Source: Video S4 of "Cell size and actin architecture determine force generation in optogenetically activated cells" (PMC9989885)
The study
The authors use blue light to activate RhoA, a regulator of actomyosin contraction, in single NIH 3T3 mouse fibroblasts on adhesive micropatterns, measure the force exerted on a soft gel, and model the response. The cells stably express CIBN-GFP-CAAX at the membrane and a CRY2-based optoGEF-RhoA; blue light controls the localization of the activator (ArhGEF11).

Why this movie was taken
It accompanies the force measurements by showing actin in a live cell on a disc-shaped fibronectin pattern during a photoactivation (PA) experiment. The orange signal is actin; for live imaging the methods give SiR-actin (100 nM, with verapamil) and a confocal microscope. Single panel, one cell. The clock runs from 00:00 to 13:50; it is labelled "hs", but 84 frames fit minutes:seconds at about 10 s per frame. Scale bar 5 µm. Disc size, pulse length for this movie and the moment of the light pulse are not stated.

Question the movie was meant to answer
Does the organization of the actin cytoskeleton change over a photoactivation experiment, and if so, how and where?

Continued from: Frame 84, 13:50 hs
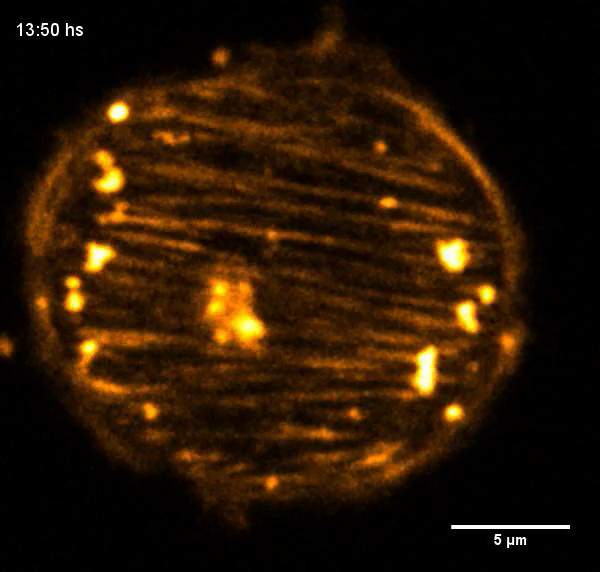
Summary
This fibroblast holds a disc-shaped footprint through adhesions while, probably, myosin II tensions its actin and RhoA sets contraction and assembly. The clock most likely reads hours:minutes, since the paper's force movies use "hs" for hour-long clocks and turnover would otherwise be implausibly fast. At 00:00 the cell has a rim, transverse stress fibers and steep bundles. By about 04:00 actin signal has risen roughly threefold throughout, and steep bundles form, splay and vanish on both flanks while the transverse axis survives. From about 02:30 bundles collapse into dense actin bodies, which multiply after 04:00 and partly gather centrally by 05:20. Between 06:00 and 07:00 turnover slows. Through 08:30 bodies collect centrally and on both flanks, often at fiber ends. By 09:40 the transverse array is more aligned than at the start and steep bundles stay rare. From about 08:00 signal falls, most at the rim. Around 11:00 both edges beside the fibers pull in. At 13:50 the cell is about 19 µm across its fibers, versus 20.6 µm at the start, but not shorter along them.

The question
Partly. Actin organization clearly changes: steep bundles (00:00, 03:10) give way to dense bodies (05:20), which settle centrally and on the flanks (08:30, 13:50), while the rim strengthens and later fades. The basic plan of a rim plus transverse fibers along one axis persists, so individual bundles change more than overall architecture. The movie does not show that RhoA activation caused this. No pulse is marked and there is no unlit control. The cell-wide changes (brightening, slower turnover, dimming) take an hour or more, whereas in the paper's force movies one pulse raises force within 2-4 minutes and force relaxes in under 10. On the hours:minutes clock such a response would fit between two frames, so this movie can neither show nor exclude it. In other 3T3 fibroblasts, local RhoA activation raised force without forming new stress fibers (PMC5477492). The slow changes fit the probe at least as well: SiR-actin aggregates actin from 0.1 µM, more so with verapamil (PMC12684325). In progenitor cells, jasplakinolide at similar doses first strengthened cortical actin, then gave thick bundles and patches, and after a day left masses near the nucleus without a cortex (PMC3511387). Light stress and focus drift remain possible.

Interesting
1. Dense bodies end near transverse fiber ends on both flanks (08:30, 13:50). They may be collapsed bundles that become nodes for new fibers, or probe-induced aggregates that fibers happen to meet. The position is clear; the function is a guess. Image myosin and paxillin with them, cut attached fibers by laser, and repeat with LifeAct without SiR-actin or verapamil.

2. One fiber axis survives repeated rebuilding on a disc that favors none. Other fibroblasts on discs also end with parallel fibers after breaking symmetry (PMC6432717). Lasting adhesions or the nucleus could store the direction. The persistence is fairly certain, the mechanism unknown. Track adhesions, then wash out a ROCK inhibitor and ask whether the same axis returns.

3. The cell narrows only across its fibers as the rim fades (11:20, 13:50). Fibers may hold their ends anchored while edges lacking such support yield. Confidence is good for the shape, which holds at several edge thresholds although focus could still affect it, and low for the cause. Combine z-stacks with a membrane marker and traction maps, with and without light.

